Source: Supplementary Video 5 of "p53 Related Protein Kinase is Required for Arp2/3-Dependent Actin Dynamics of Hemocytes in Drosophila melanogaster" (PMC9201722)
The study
The authors use RNAi and overexpression in Drosophila hemocytes to test whether the kinase Prpk has a role in actin dynamics, cell shape, migration and immune responses, and how it relates to the Arp2/3 complex and the small GTPase Rab35.

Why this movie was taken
It is the control in a set of films of random hemocyte migration in living pupae, 15-20 h after puparium formation; the other films show knockdown or overexpression conditions. Hemocytes express EGFP from a hemocyte driver (Hml-Gal4, 2xEGFP), with no RNAi; the signal, shown in grey, marks the hemocytes and is not an actin marker. The operculum was removed and the pupa mounted ventral side down. There is a single panel, labelled Control. Each frame is a confocal projection of 15 slices 1 µm apart (40x objective), one every 2 min; the printed clock runs from 0 to 28 min. Scale bar 50 µm.

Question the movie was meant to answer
How do control hemocytes move and change shape in the pupa over about half an hour, and how fast do they travel?

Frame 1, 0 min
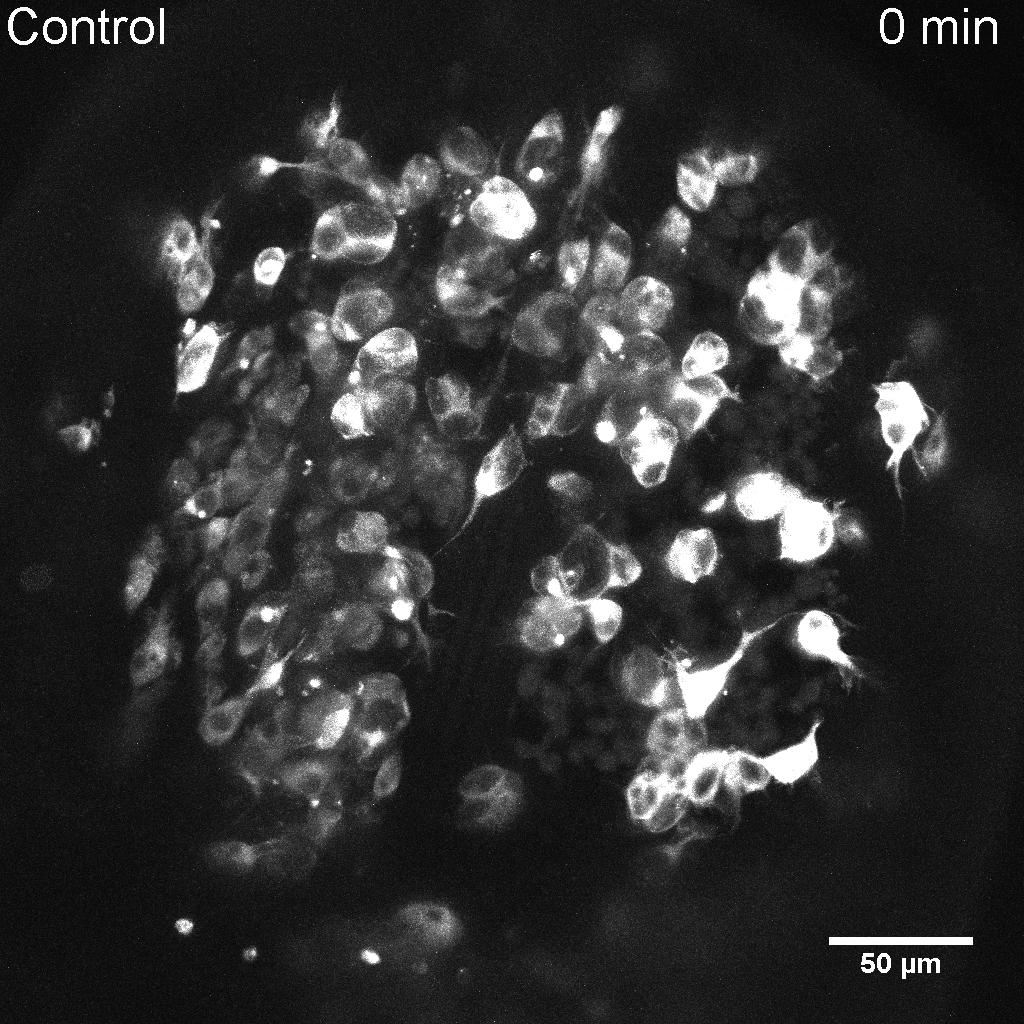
These are hemocytes in a living pupa, almost certainly mostly plasmatocytes, the macrophages of the fly, marked by EGFP under the Hml driver. At this stage of metamorphosis, larval tissues are being broken down, and hemocytes are known to disperse through the body, crawl without a fixed direction and engulf debris. Crawling normally depends on Arp2/3-branched actin pushing out broad lamellipodia, on thinner actin-based extensions, and on myosin contraction and release of adhesions to bring up the rear. EGFP fills the cell rather than labelling actin, so it reports outline, position and excluded volume. This control sets the baseline speed and shape changes against which the Prpk, Arp2/3 and Rab35 manipulations can be judged.

At the start the population is dense and mixed. Many hemocytes are rounded, about 15-25 µm across, and touch in clusters. Others are polarised, including spindle-shaped cells with a thin process and a very bright angular cell with a long process reaching toward a neighbour. Many contain large rounded areas that exclude EGFP; some are nuclei, but the multiple or very large ones are probably phagocytic vacuoles, as described in pupal hemocytes that have eaten larval tissue (PMC3863427). Which processes lead and which trail cannot be told until cells move.

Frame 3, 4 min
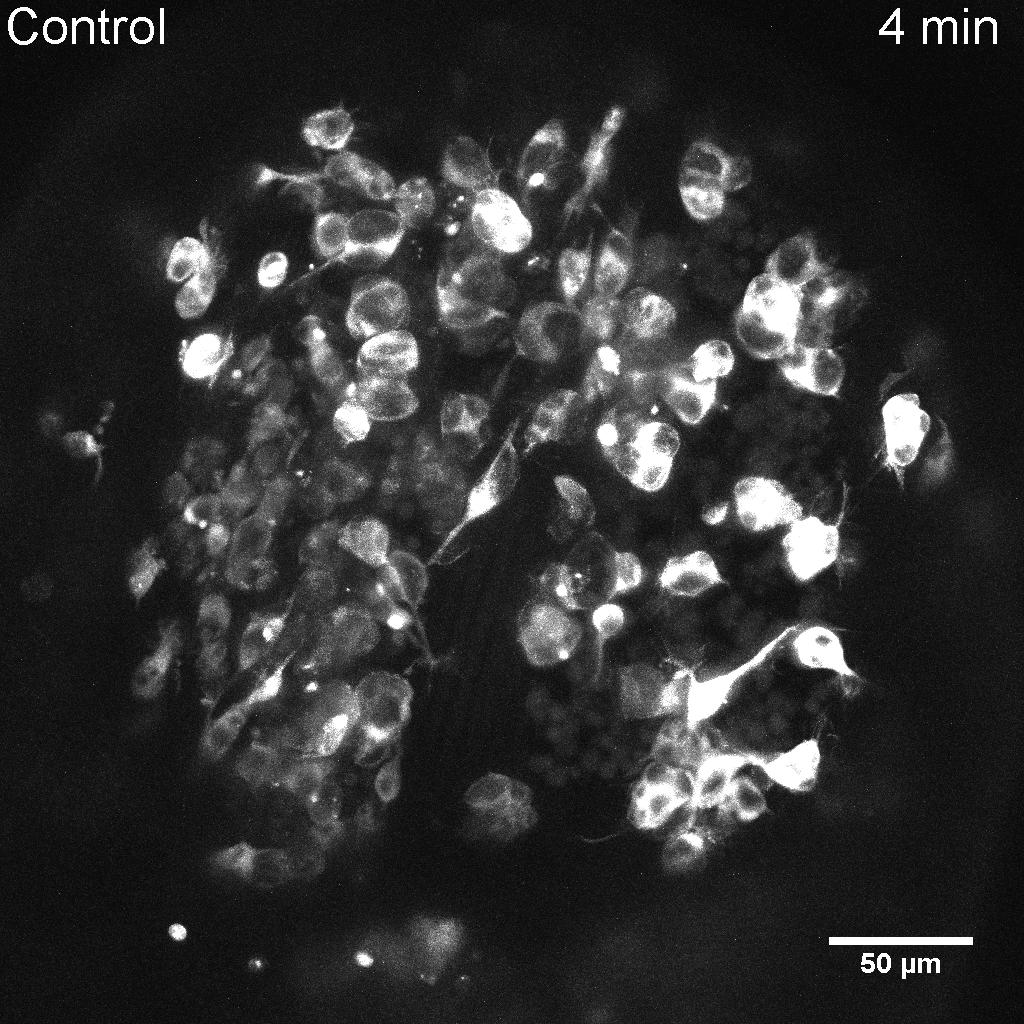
Hemocytes are crawling individually rather than as a stream, and shape changes run ahead of net travel. The central spindle cell is the clearest case. Its thin process, which runs along the edge of the midline gap toward a vacuolated cell, thickens and ends in a small fan while the EGFP-filled body shifts about 7 µm into it (roughly 1.7 µm/min after subtracting the slow drift of the whole specimen), and its opposite end draws out thin. The thin process is therefore the front. Actin probably extends and anchors it, and contraction then pushes cytoplasm forward.

The bright angular cell likewise fills its long arm, which now reaches its neighbour. A nearby round hemocyte becomes angular with pointed corners, but it travels only about 3 µm relative to the tissue, so its change is mostly one of shape. Conversely, the triangular cell at the lateral edge shortens its tail and becomes compact.

Most clustered, vacuolated cells moved only a few micrometres, much of it shared drift, and are probably held by adhesion, crowding or feeding. The lack of a common direction among the cells that do move fits random migration.

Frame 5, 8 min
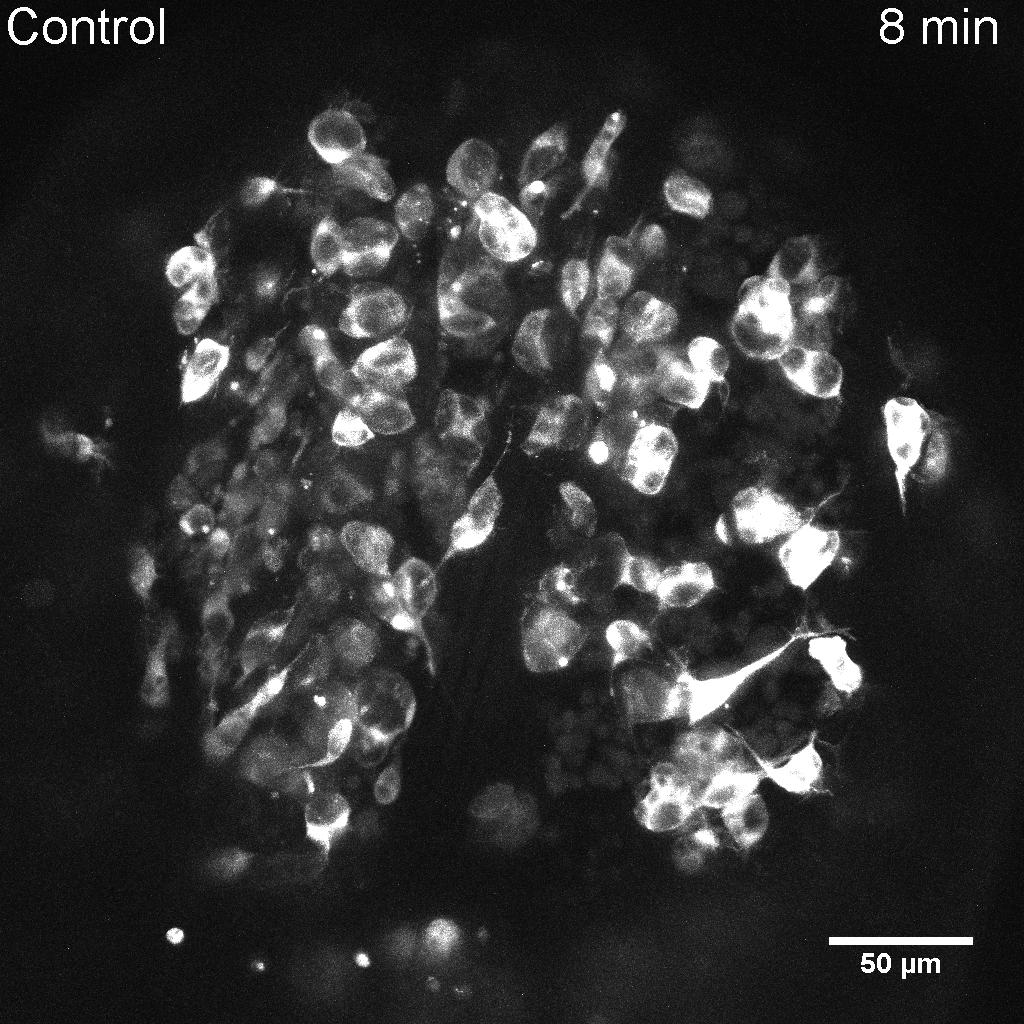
Hemocytes are now completing the crawling cycle: protrusions made earlier hold while the rear lets go. The central spindle cell shows this best. Its front process stays near the same spot as the EGFP-filled body advances about 7 µm through the tissue (roughly 1.8 µm/min; specimen drift makes it look nearer 10 µm), and mainly after 6 min its rear collapses forward, leaving a thin beaded strand, probably a retraction fibre still stuck to the substrate. Myosin contraction and adhesion release would explain such a sudden step.

Contacts are short-lived. The bright angular cell's arm is continuous with its neighbour at 6 min, but by 8 min the neighbour has compacted and moved about 8 µm away, leaving the arm with a branched, nearly free tip. This resembles the contact repulsion known in embryonic hemocytes (PMC4398973), though independent migration is also possible.

The triangular cell at the lateral edge re-extends the process it had shortened, so its retraction was reversible. A compact bright cell below a large vacuolated one, which had put out a fine process, also shifts about 7 µm. Clustered, vacuolated cells still barely travel, so speeds vary widely even in controls.

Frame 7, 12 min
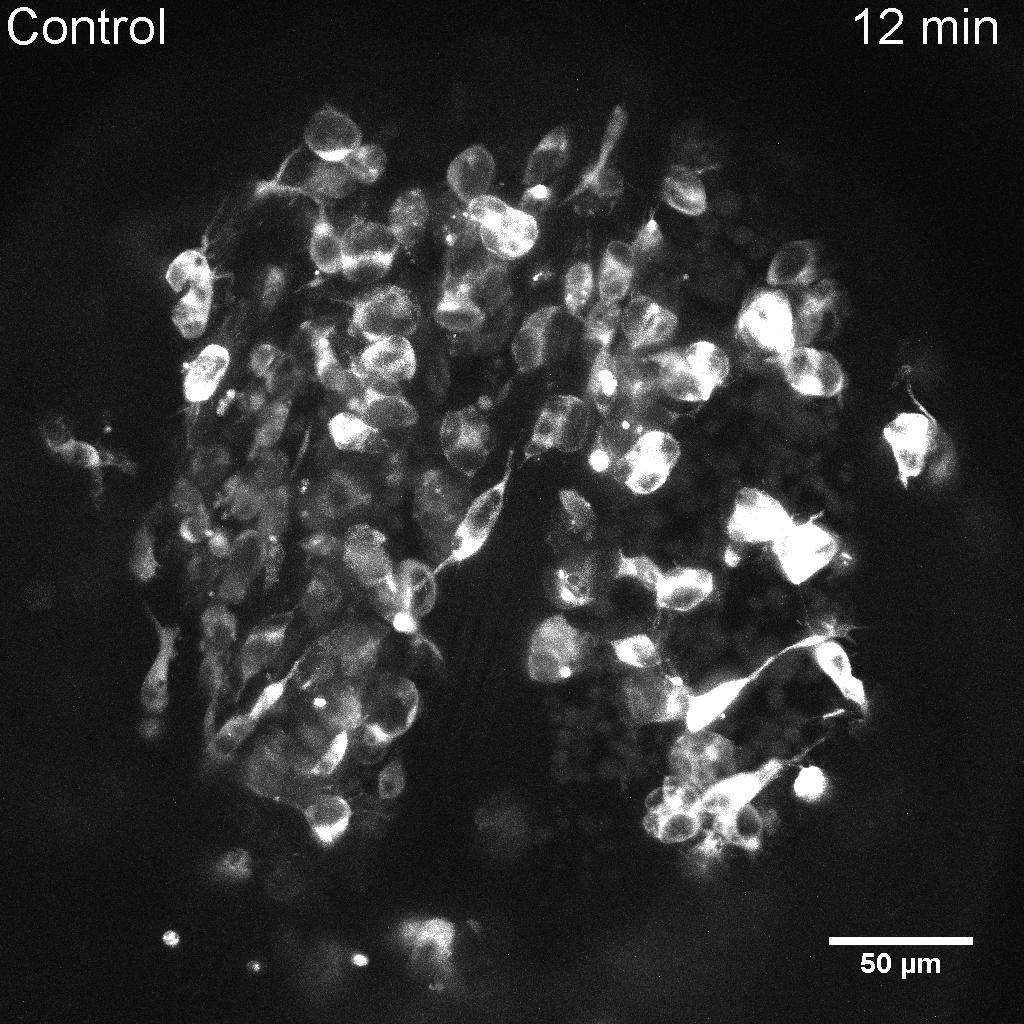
Hemocytes are remodelling more than they travel: even active cells pause, and their processes can be reused. The central spindle cell's body barely moves, while the end bearing the beaded strand refills with EGFP-containing cytoplasm. That strand was therefore probably a live tether, and the cell's front and rear may be interchangeable.

In the vacuolated cluster near the bright angular cell, one hemocyte pushes out a broad wedge, which by 12 min carries a thin leading process. The spiky cell beside it loses its extensions after 10 min and becomes a compact sphere. Adhesion loss with cortical contraction, perhaps after contact, would fit; early division or death is also possible.

The angular cell's arm persists with a fan of fine branches, and its neighbour elongates back to meet it, which weakens my suggestion of contact repulsion. Near the upper lateral edge, a small hemocyte stretches into branches reaching toward several neighbours, probably exploratory. Most clustered cells remain in place.

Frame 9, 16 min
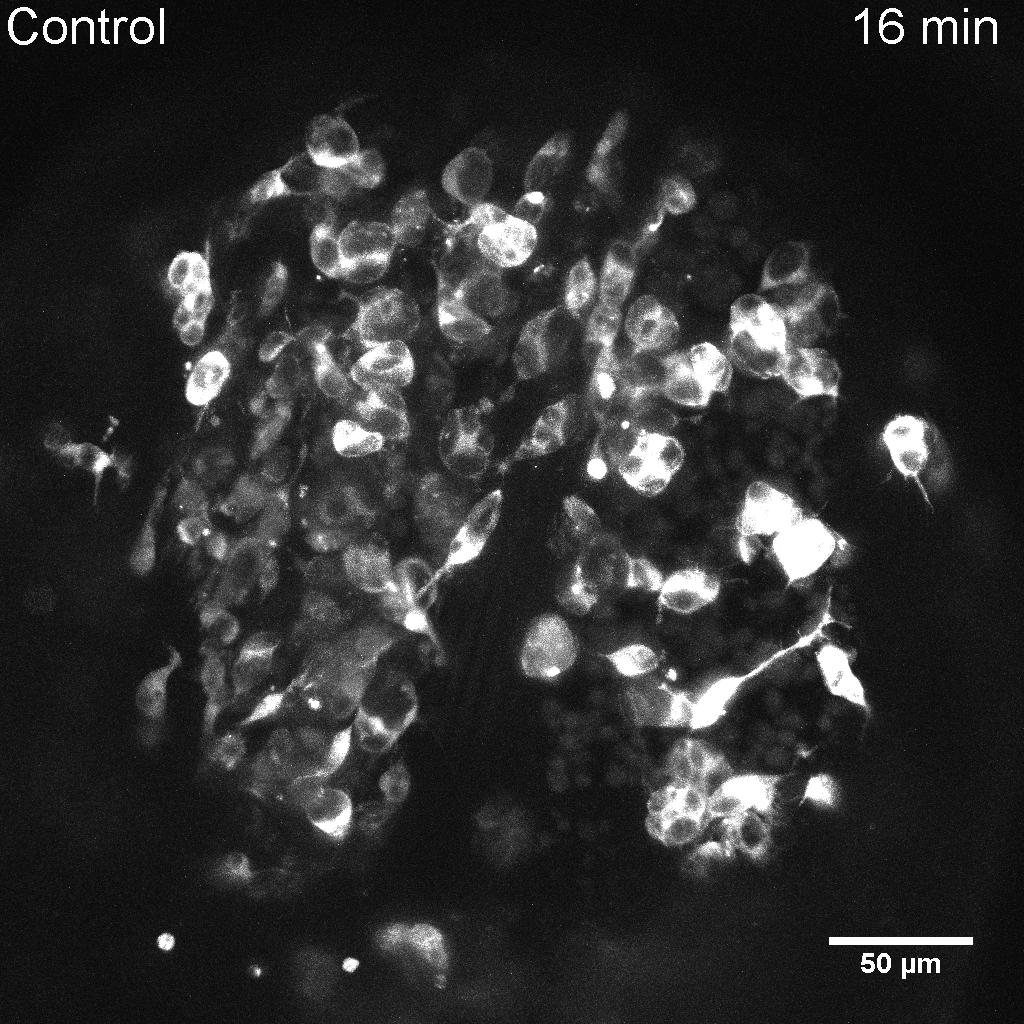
Hemocytes are mostly withdrawing and re-forming processes rather than travelling. The central spindle cell loses its trailing process over these 4 min: the strand thins, parts from the body and leaves that rear end blunt, while the body moves only a few micrometres and the leading process stays thick and attached beside the vacuolated cell it reached earlier. This looks like delayed rear release, the step that ends a crawling cycle, rather than a reversal. Across the midline gap, a rounded vacuolated cell tapers toward the remnant of the withdrawn strand. The triangular bright cell at the lateral edge, whose tail had shrunk to a stub by 12 min, regrows it through a forked stage into a thin process. The curled process at its other end goes out of view; it runs along a dim cell pressed against this one, so it may not belong to the bright cell.

The rounded sphere beside the cluster becomes pointed again by 16 min, so its rounding was reversible and death or division is now unlikely. The neighbouring wedge cell pulls in its leading process. The small branched hemocyte gathers more cytoplasm into its body but keeps two short processes, and the bright angular cell's arm thins and keeps fewer branches. Local actin loss plus contraction probably removes unproductive protrusions, allowing direction changes.

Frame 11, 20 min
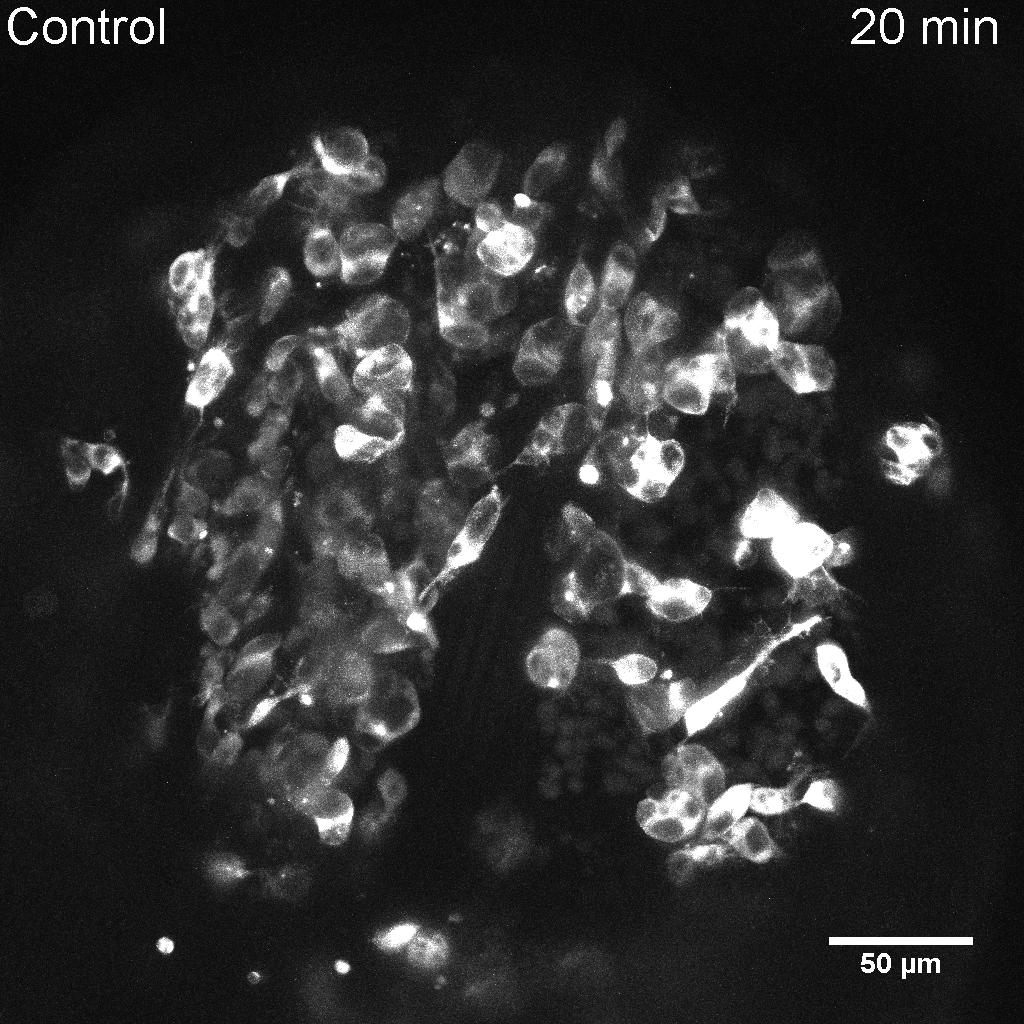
Hemocytes are still turning over protrusions more than they travel. The bright angular cell's arm reaches up to the very bright pair at 18 min, then loses its branched tip by 20 min, while its shaft thickens. Its rear stays in place within about 1 µm of the tissue, so the cell is redistributing cytoplasm into the arm without yet crawling. Its neighbour withdraws its own process and ends blunt. This separation fits either contact repulsion or independent retraction.

As that tip withdraws, a dim fan edged with spikes, in view from 18 min, spreads from the very bright pair. It is probably a lamellipodium with filopodia, thin enough to hold little EGFP, although an underlying cell is possible. The bright cell at the lateral edge drops its regrown process within 2 min and rounds up, exposing several probable vacuoles.

The central spindle cell stays put with its leading process attached, while its rear tip meets the tapered cell across the gap by 18 min. One hemocyte at the opposite lateral edge fades, probably by leaving the imaged depth, a reminder that projections miss vertical travel.

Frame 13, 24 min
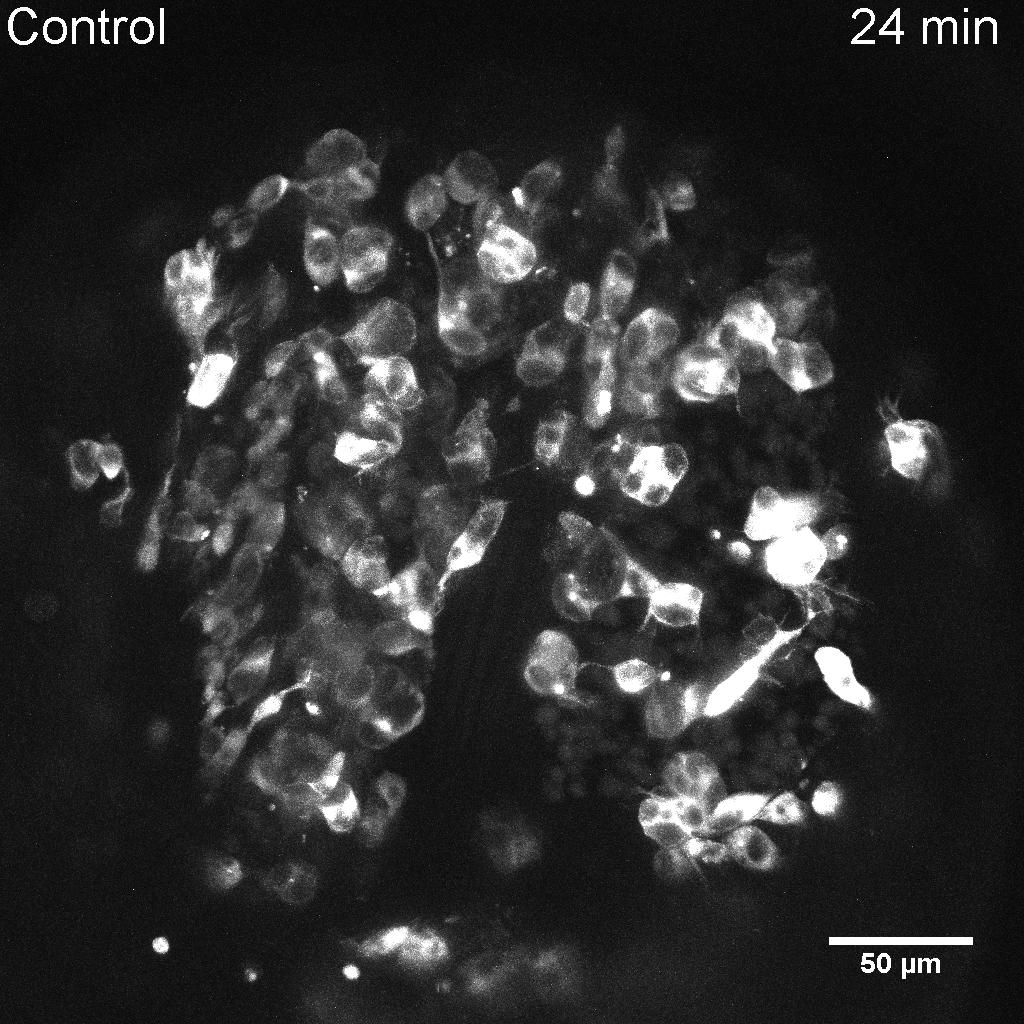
Hemocytes combine rear retraction with renewed probing, and the bright angular cell resumes crawling toward its arm. Its rear advances about 8 µm, almost all by 22 min, and then pauses, while the arm stays thick and its tip meets the spiky fringe of the very bright pair. The arm is thus working as a front, and it sprouts thin sheets and spikes along its flanks from 22 min. Rear release with myosin contraction, against a front that still grips, would explain the sudden step. The fringe of the pair persists as separate fine spikes, which supports filopodia rather than an underlying cell.

Across the midline gap, the tapered cell pulls its cytoplasm back by 22 min, leaving a thin thread, probably a retraction fibre still anchored. The central spindle cell hardly travels, though its leading process shortens. The bright lateral cell, rounded at 20 min, has a tuft of finger-like protrusions at the end opposite its old tail by 24 min, probably starting to repolarise, although the dim cell wrapped against it could contribute. In the lower cluster the wedge is now plainly two cells joined at a narrow point, probably overlapping hemocytes moving apart rather than a division, and the pointed cell beside them rounds up. Most clustered cells remain in place.

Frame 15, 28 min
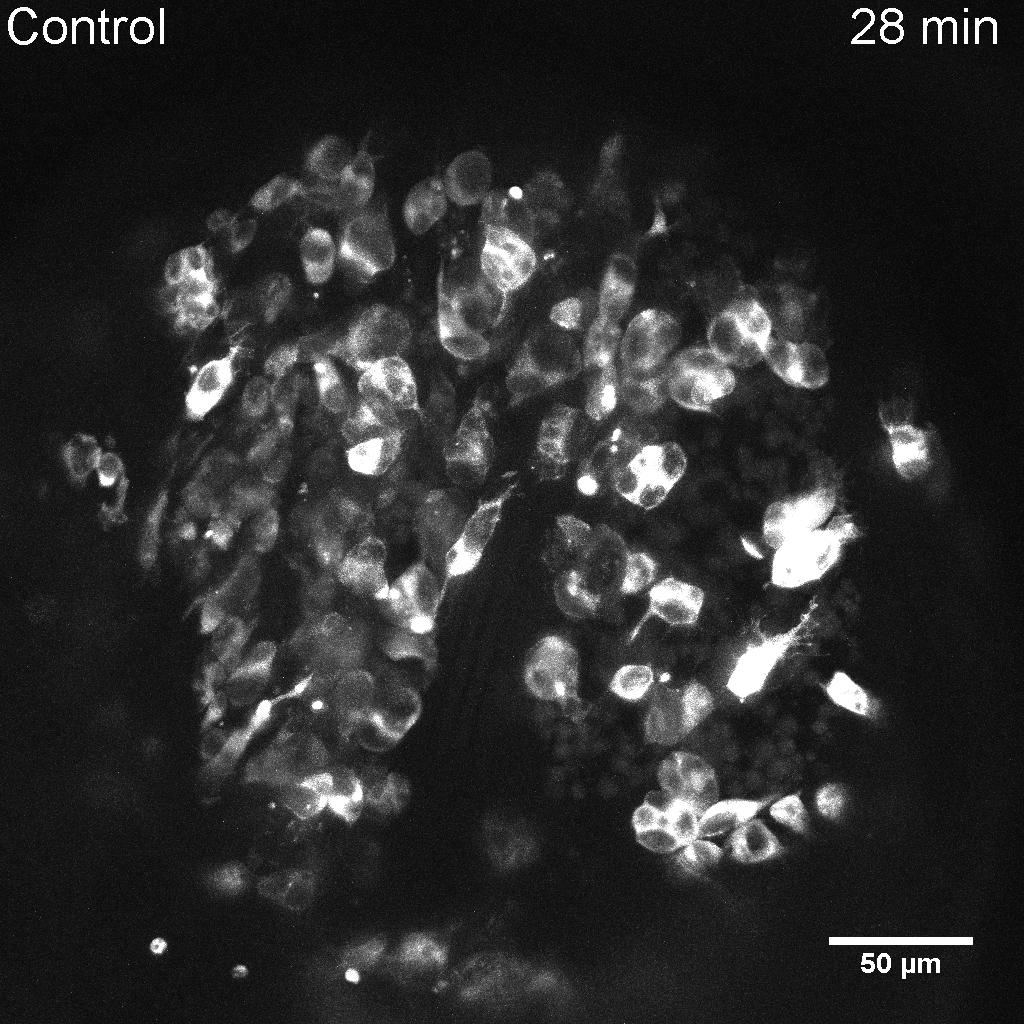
Hemocytes end the film crawling in bursts, with the rear catching up in steps while the front holds. The bright angular cell's rear stays put until 26 min, then springs forward about 12 µm by 28 min (roughly 6 µm/min), making the body short and broad, while its arm tip hardly shifts. This second step supports reading the arm as the front; tension from myosin probably builds until rear adhesions fail. The very bright pair loses its spiky fringe, ending contact with that tip, while fine, probably filopodial spikes line the arm. The angular cell's former neighbour, lateral to it, also shortens by 26 min, pulling in the end that had faced the arm.

The central spindle cell extends a thin, ragged process into the midline gap from its original rear, where it had withdrawn one. Both ends can therefore probe, but the body does not crawl back, so a reversal of polarity remains unproven. The bright lateral cell keeps a tuft, now broader, without travelling. Most clustered, vacuolated cells remain in place, so peak bursts greatly overstate the population's net speed.

